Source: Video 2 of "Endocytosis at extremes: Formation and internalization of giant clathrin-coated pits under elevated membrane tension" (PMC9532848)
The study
The authors use super-resolution structured illumination microscopy to film clathrin coats at the plasma membrane of live cultured human SUM159 cells and in tissues of living Drosophila embryos, and ask how mechanical conditions affect the coats.

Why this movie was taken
It shows clathrin coats inside a living tissue, the amnioserosa of a late Drosophila embryo (described as about stage 14), with no added treatment mentioned. The embryo expresses clathrin-mEmerald through UAS/GAL4; the single channel, displayed black to orange to yellow-white, reports clathrin. Imaging is TIRF-SIM, which excites only a shallow layer next to the coverslip, at 22 °C, with the dechorionated embryo in halocarbon oil. The movie has a wide view and a closer zoom (a blue box marks the zoomed area and an arrowhead one structure). A clock in seconds is printed, 0 s in the first frame and 58 s in the last usable one; it may restart when the view changes. Acquisitions were 2 to 6 s per frame. Scale not stated.

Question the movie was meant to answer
What do individual clathrin-coated structures in this tissue look like, and how do they change over time?

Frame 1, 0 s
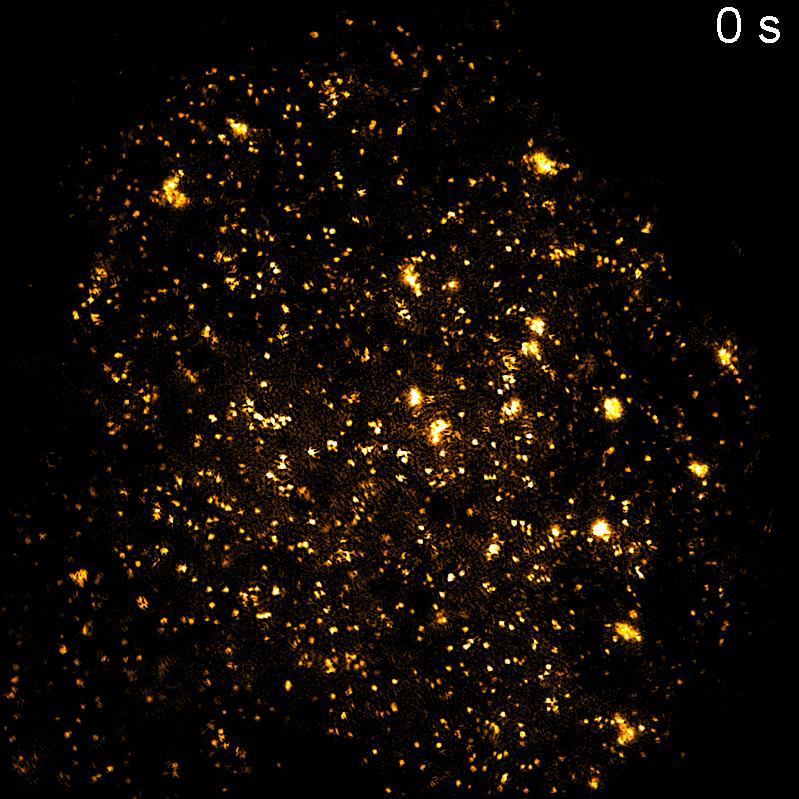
The amnioserosa is a sheet of large, very flat epithelial cells covering the embryo's dorsal gap; around this stage its cells shrink their apical surfaces as the flanking epidermis closes over them. These cells take up membrane and receptors through clathrin-coated pits. Adaptors such as AP2 recruit clathrin triskelia from the cytosol, the triskelia assemble into a lattice as the membrane bends into a bud, dynamin cuts the neck, and Hsc70 with auxilin strips the coat for reuse. In cultured cells this typically takes tens of seconds to a couple of minutes, so a minute of filming should catch some coats forming, growing or disappearing, and super-resolution may show how their footprint changes as they curve.

At this moment the tissue carries many coats at once: clathrin-mEmerald marks hundreds of separate small puncta, probably individual pits at different stages of assembly, where the surface lies close enough to the coverslip to be excited. Some puncta sit in tight groups, which may be neighbouring pits or larger assemblies. The few much larger, irregular bright bodies are probably clathrin on endosomes or Golgi-derived membranes near the surface, though plaques or pit clusters are possible. Cell borders are unlabelled, so coats cannot be assigned to particular cells, and one frame cannot separate growing coats from stable ones.

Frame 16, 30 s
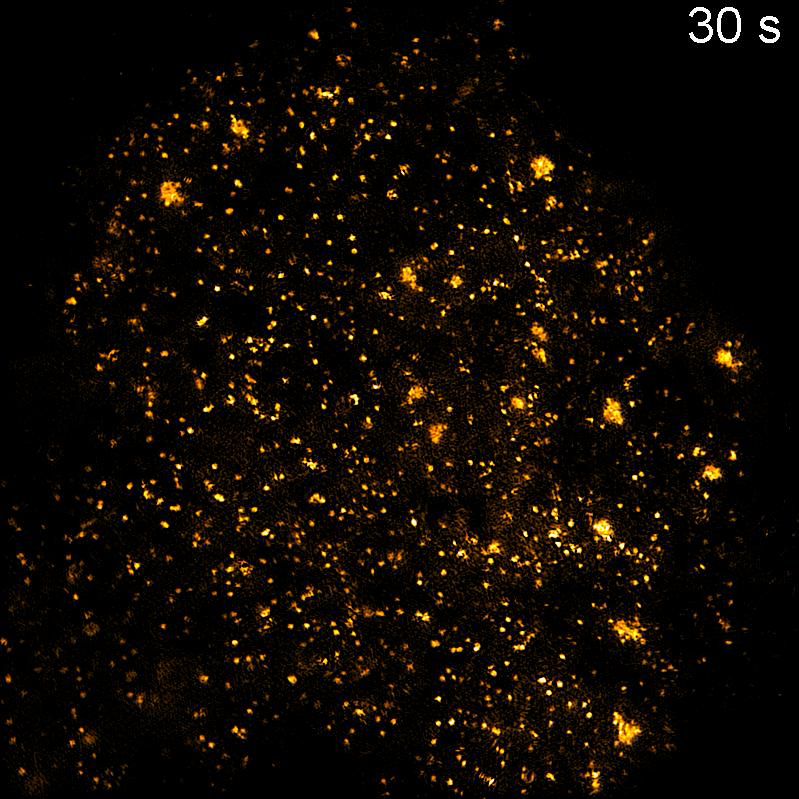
The amnioserosa cells keep a similar abundance of small clathrin structures while rearranging which ones are present. The large bodies stay near their original positions, so the tissue has barely slid, yet many puncta between them no longer match those of 30 s earlier. The tight row of bright puncta near the middle of the tissue, for example, loosens within about 10 s and is largely gone as a row by now. Pits budding and uncoating while others assemble would explain this, but so would small clathrin-bearing vesicles moving sideways or leaving the shallow excited layer; without individual tracks, lifetimes cannot be read here.

The large bodies persist throughout with slightly changing outlines, which argues against single short-lived pits and fits endosomal or Golgi-associated clathrin, or long-lived clusters. Several central ones dim gradually. Because the brightest signals fade broadly, bleaching or slight retreat from the coverslip is as likely as clathrin loss.

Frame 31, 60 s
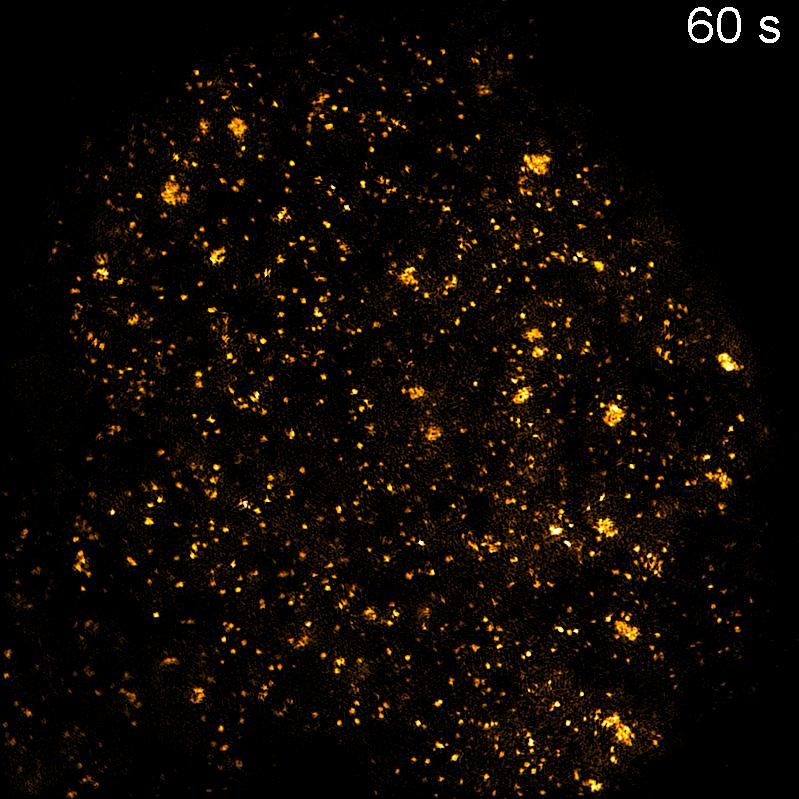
The amnioserosa cells keep turning over their small clathrin structures against a fixed set of larger bodies, which now hold their places for a full minute. One structure near the middle of the tissue opens from a notched lump at 30 s into a ring with a dim centre, clearest at 34 and 40 s. It then fades while its centre stays dim to about 46 s, and is only fragments by 50 s. Its rim keeps a similar radius while losing over half its signal, unlike a coat closing inward to a small bud. A large, low-curvature coat dissolving, or a clathrin-bearing endosome leaving the excited layer, fits better than one ordinary pit budding. Elsewhere, puncta toward the upper left of the central region gather into a tight group by about 44 s, which loosens again by 60 s but is still there.

The tissue's total clathrin signal falls smoothly, by about a fifth in this minute, while the number of puncta standing out above their surroundings hardly changes; bleaching explains that best. On top of it the large bodies change unequally. One central body loses over half its signal while others hold or regain theirs, which points to local clathrin exchange or small depth shifts as well.

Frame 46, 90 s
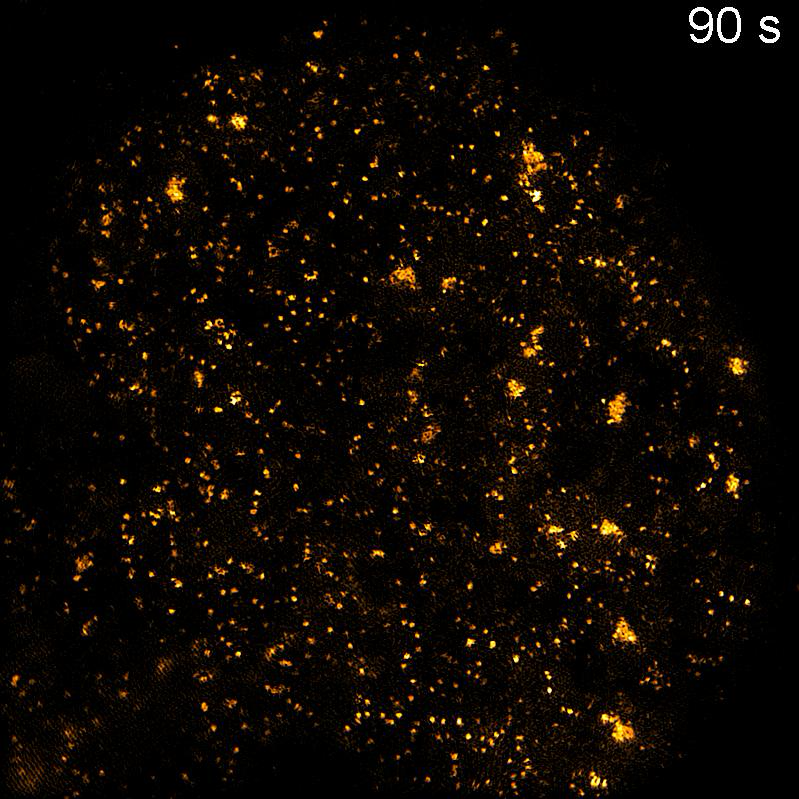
The amnioserosa cells continue exchanging small clathrin structures, and a site that empties can fill again. The compact group noted from about 44 to 60 s weakens by 64 s and is almost gone by 72 to 74 s. A compact bright structure then appears at the same place by 78 s, is stronger by 84 to 88 s and stays to 90 s. Renewed coat assembly at one membrane site would look like this; repeated pit formation at such hot spots is known from cultured cells [PMC2731173]. A clathrin-bearing endosome that sank out of the excited layer and returned would look the same.

The larger bodies mostly persist, but they remodel. One near the upper flank changes from compact to elongated, with a bright small structure beside it from about 76 s. This could be clathrin loading onto an endosomal or Golgi-derived bud, or simply a nearby pit. Two central bodies lose much more signal than the tissue as a whole and one breaks into fragments, while others stay bright. The general decline, now about a quarter of the starting signal, fits bleaching; the unequal losses add local clathrin exchange or depth shifts to it.

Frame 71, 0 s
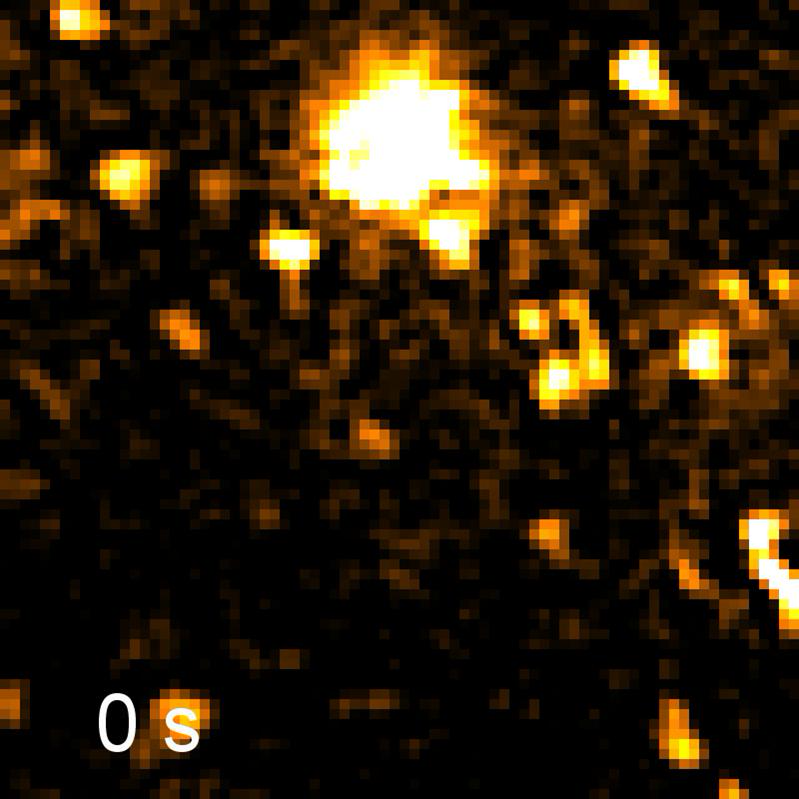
The amnioserosa cells carry on exchanging small coats around long-lived bodies through the end of the wide view at about 118 s. By about 106 s, the large body near the upper flank has pulled back from its elongated shape, and its bright neighbour has faded. This fits a transient pit, or a bud that left or shed its clathrin, better than steady loading onto the body. The group that refilled by 78 to 90 s is gone again by about 110 s.

The view now moves to a small patch beside one of the persistent bodies and replays the first minute of the same recording, so differences from the last wide view are not events. The body is displayed too bright to read its interior, but it far exceeds its neighbours in size. Most of these are compact spots, plausibly single pits. Near it, clathrin forms a broken ring around a dim centre, and at the patch edge it forms a curved band. The ring could be one large curved coat, several pits packed together, or clathrin patches on a small endosome. Whether its parts change together or separately should help decide.

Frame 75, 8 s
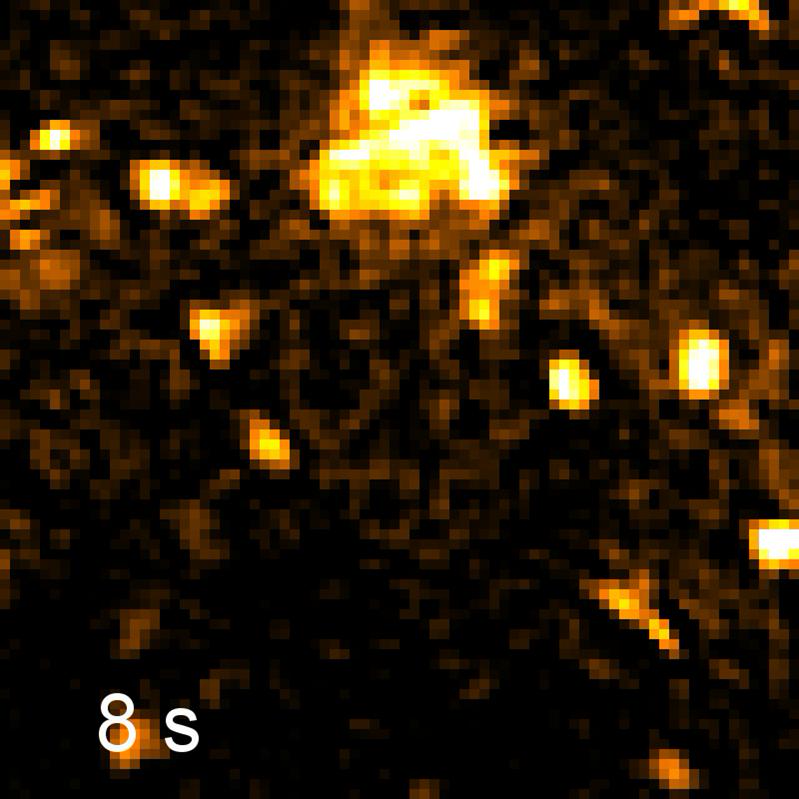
The ring of clathrin beside the large body comes apart piece by piece: its upper parts fade by 2 s, and the lower ones draw together or are replaced by one compact spot by 4 s, which then persists. Such uneven loss favours separate pits or clathrin patches on a small endosome over a single coat closing evenly, though asymmetric closure remains possible. The curved band at the patch edge also divides by 6 s and leaves one compact piece.

Elsewhere, two bright spots beside the body vanish within about 2 to 4 s. That fits rapid uncoating after scission, but departure from the excited layer would look the same. Others brighten over 4 to 8 s, probably as triskelia assemble or structures enter the layer.

The large body dims enough to reveal uneven internal patches, consistent with a multi-domain endosome or a pit cluster. A small structure touching it separates by 2 s, apparently reconnects at 6 s, then dims and lies farther away, so true budding is not established.

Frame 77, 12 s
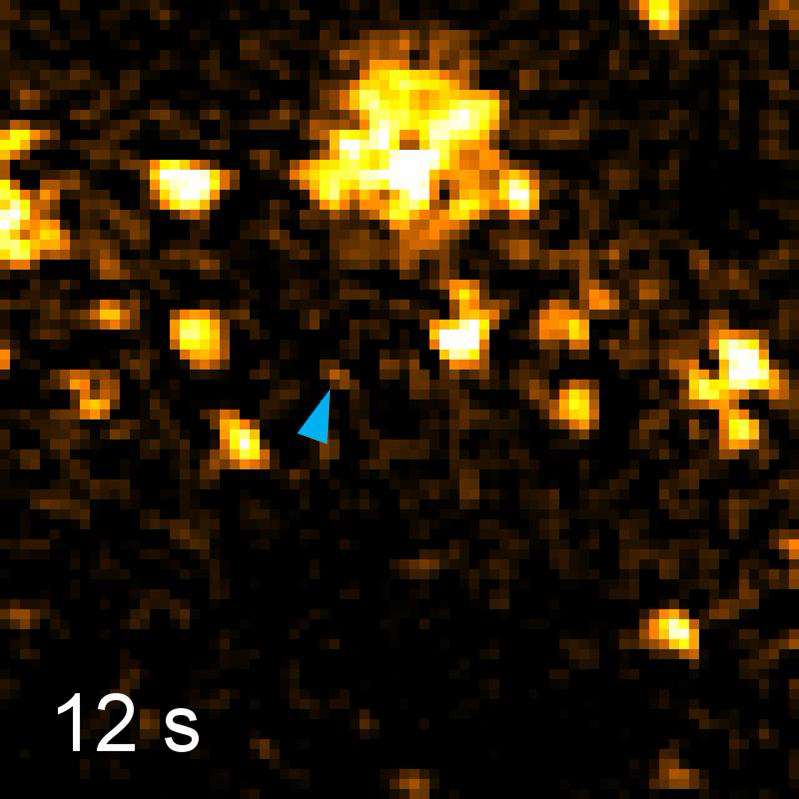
The amnioserosa cells now show, at the arrowhead, what may be the start of a coat: clathrin there is barely above background at 12 s, so a few triskelia could be gathering on the membrane, but only continued growth would distinguish nucleation from noise.

Other structures change much faster. Beside a bright spot on the flank away from the arrowhead, a faint neighbour becomes equally bright within 2 s, and by 12 s the pair has become a three-part cluster. That is quick for ordinary pit growth, so clathrin-bearing endosome parts moving or entering the excited layer are probably involved. A broken ring appears at 10 s and breaks up by 12 s, again unlike one coat closing evenly. By contrast, the thin streak far from the body becomes a compact spot that persists, and the spot just below the body brightens, both compatible with coat assembly.

The large body's clathrin redistributes around dim gaps, and one bright corner becomes a distinct spot still touching it: a possible bud, but not a release.

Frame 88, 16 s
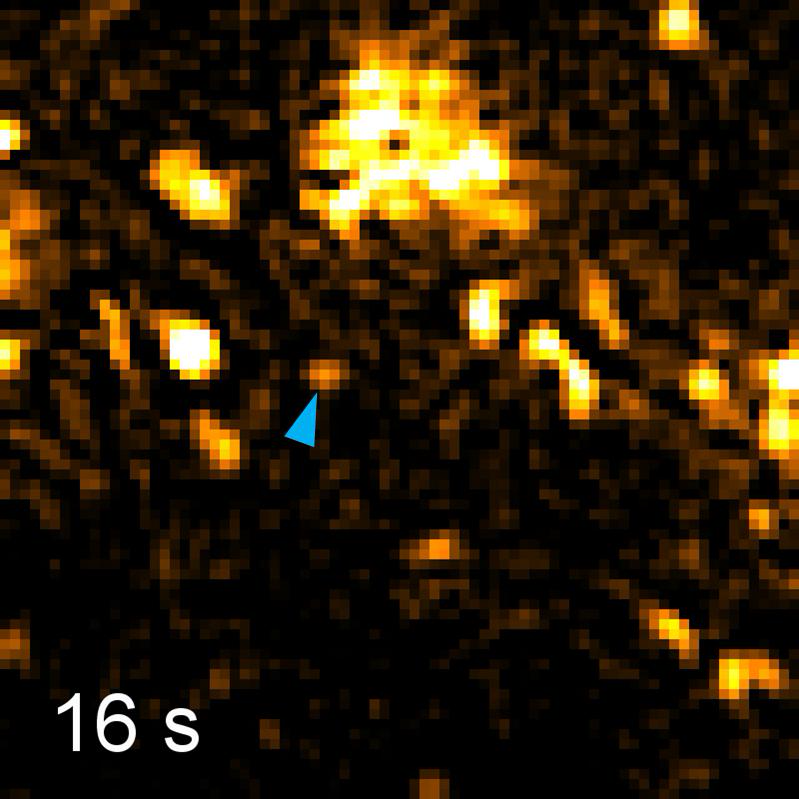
The clathrin at the arrowhead is now a faint but distinct spot, brighter and more compact than at 12 s. This strengthens the case for a coat starting to assemble, with adaptors recruiting more triskelia than are lost, though a small vesicle rising into the excited layer would look the same.

Around it, the tissue probably moved during this exposure: many separate structures stretch along similar slanting lines, which SIM reconstruction can produce from motion. The bright link now joining two previously separate structures below the large body is therefore weak evidence for fusion or a tubule. The three-part cluster opens, its two brightest parts lying farther from the third, which fits independent pits or endosome parts better than one coat.

The compact structure nearest the arrowhead on the opposite flank brightens, compatible with coat growth, while the one below it weakens. The large body's corner spot is no longer distinct, so the possible bud shows no release.

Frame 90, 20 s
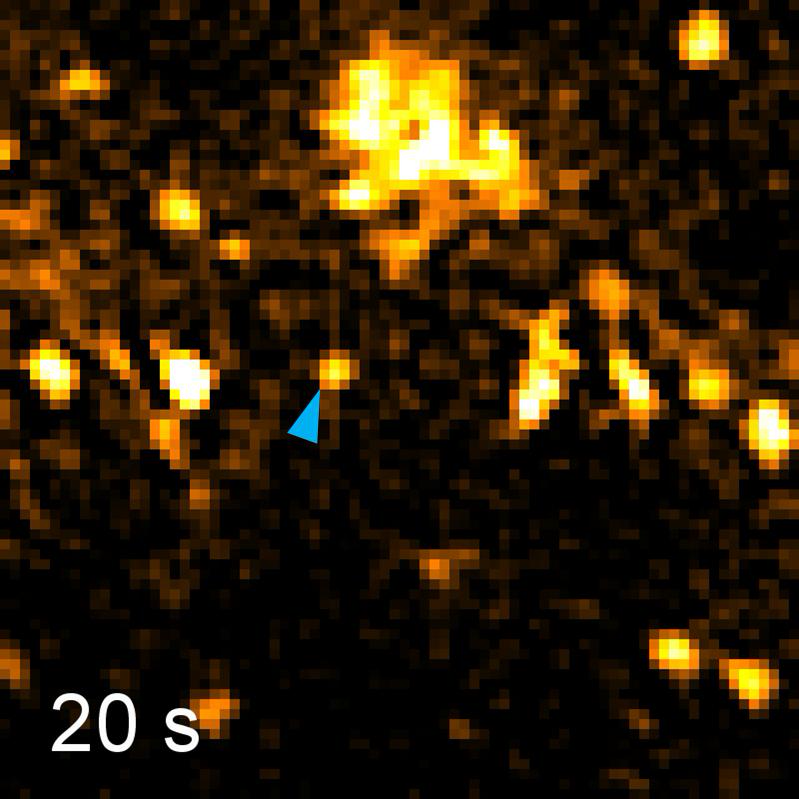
The coat marked by the arrowhead keeps growing: its clathrin brightens little by 18 s but clearly by 20 s, while it stays compact and nearly in place. Sustained gain since 12 s makes noise unlikely and fits triskelia adding to an anchored pit, though a vesicle rising into the excited layer remains possible.

Below the large body, clathrin reorganises far faster. The bright link seen at 16 s is broken by 18 s, and by 20 s the pieces form two elongated assemblies. This argues against a stable fusion and favours mobile clathrin-bearing endosomes, perhaps tubular, over ordinary pits. A bright structure at the edge beyond the arrowhead's opposite flank moves inward more than its neighbours, so tissue drift alone cannot explain it.

The former three-part cluster loses a bright member by 20 s, through uncoating or departure. The large body becomes more lobed and extends a dimmer arm below, still attached, so no release is shown.

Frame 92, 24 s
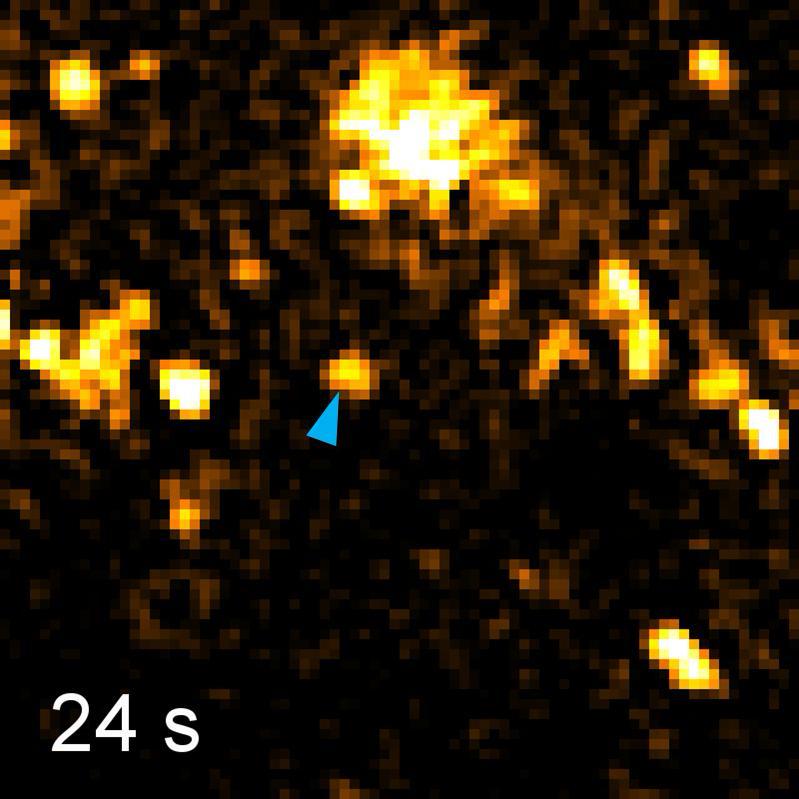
The arrowhead coat widens as it takes up clathrin: from 20 to 24 s its total signal rises by about half, in two similar steps, over a footprint about half larger, while its peak falls slightly. Triskelia adding at the lattice edge would do this, enlarging the coat before or while it bends, although slight motion or a neighbouring pit could broaden it too. Near the upper flank, another compact structure gains clathrin at both steps, also compatible with assembly.

Other clathrin structures rearrange too fast for ordinary pit growth. The two elongated assemblies below the large body give way to a scatter of separate spots by 22 s, several of which are gone by 24 s. Beside the bright, stable spot, a strong neighbour appears at 22 s, and by 24 s a branched assembly lies farther out instead. Mobile or tubular endosomes fit both cases.

The large body's lower arm fades without a visible release, while its corner spot becomes distinct again but still touches it.

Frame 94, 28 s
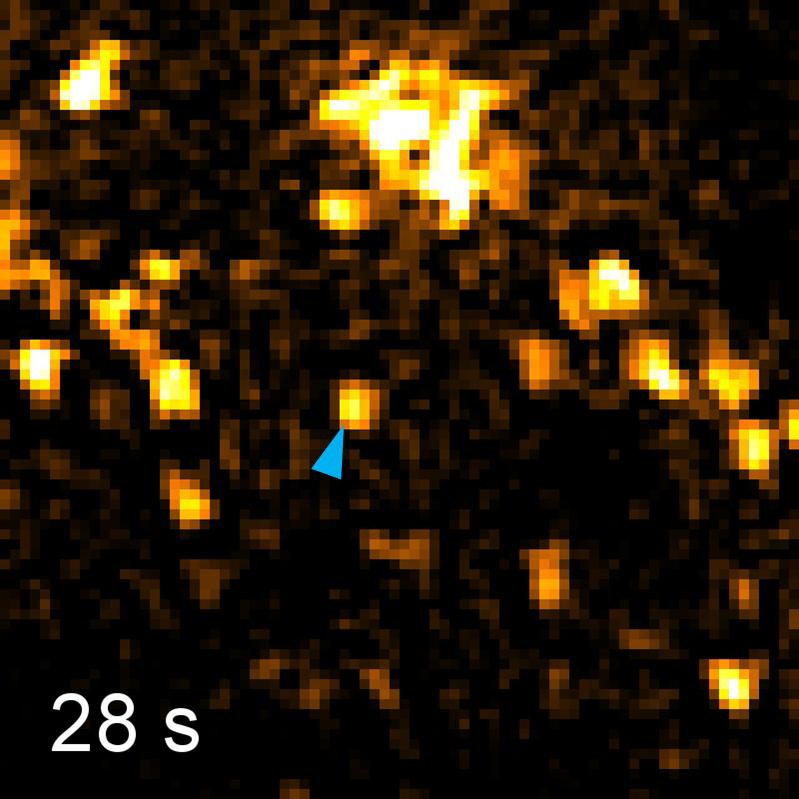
The arrowhead coat pauses: its total clathrin changes little between 24 and 28 s, while its outline shifts from a slightly larger patch at 26 s to a narrower one with a brighter peak at 28 s. The same amount of clathrin in a smaller footprint is what a lattice curving inward would show from above, but movement would also change the outline this much. The coat shifts by over half its own width away from the large body while the bright spot on its flank hardly moves, so uniform tissue drift cannot explain it; local membrane flow or a mobile vesicle could.

The large body's corner spot, still touching at 26 s, is separated by a dim gap at 28 s and is dimmer. That is the best candidate yet for a release, but the body's edge has also retracted and its interior reorganised around gaps.

The branched assembly resolves into separate spots by 26 s, then a thin chain reaches the flank spot, favouring mobile endosomal elements. A compact structure at the far upper edge fades through 26 s and is gone, through uncoating or departure.

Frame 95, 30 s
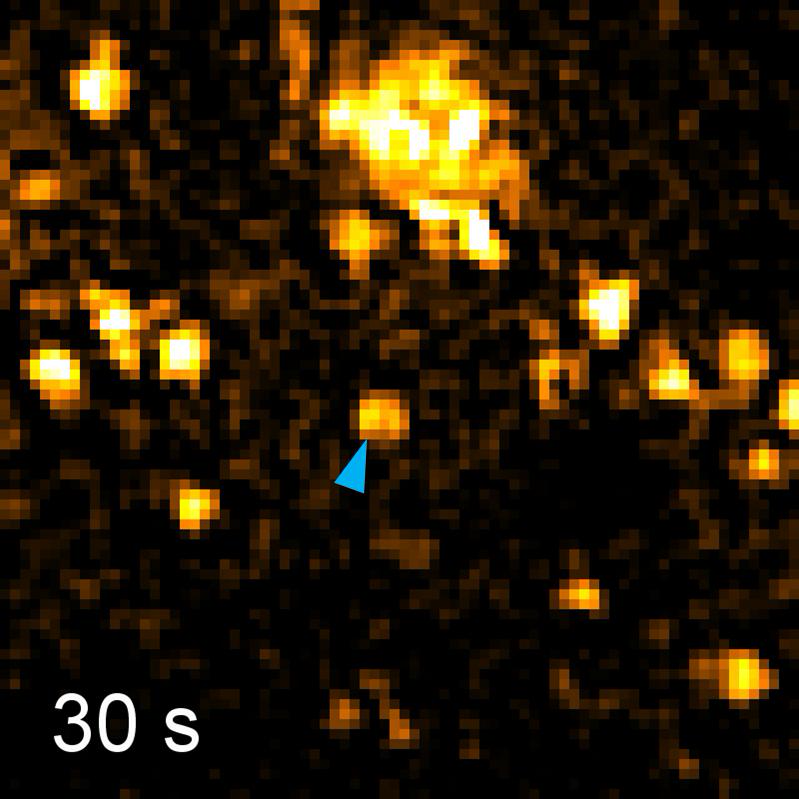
The arrowhead coat still shows no clear net gain of clathrin: by 30 s its patch is wider and its peak lower, with nearly the same total. This reverses the narrowing at 28 s, so that narrowing is weak evidence for inward curving. Most structures shift the same way over these 2 s, the coat somewhat farther, so tissue movement accounts for part of its displacement and could also blur its outline.

The chain to the flank spot breaks. The spot brightens and moves toward the body side, closer to the chain's remaining pieces, while its outer neighbour only drifts. A shortening or dividing endosomal tubule would do this; separate mobile vesicles remain possible.

The large body's former corner spot stays apart, strengthening the case for separation, though not for scission. The body also pushes out a bright elongated lobe below, still attached. On the opposite side, a compact structure becomes a weak, broken ring, through coat rearrangement or partial clathrin loss.

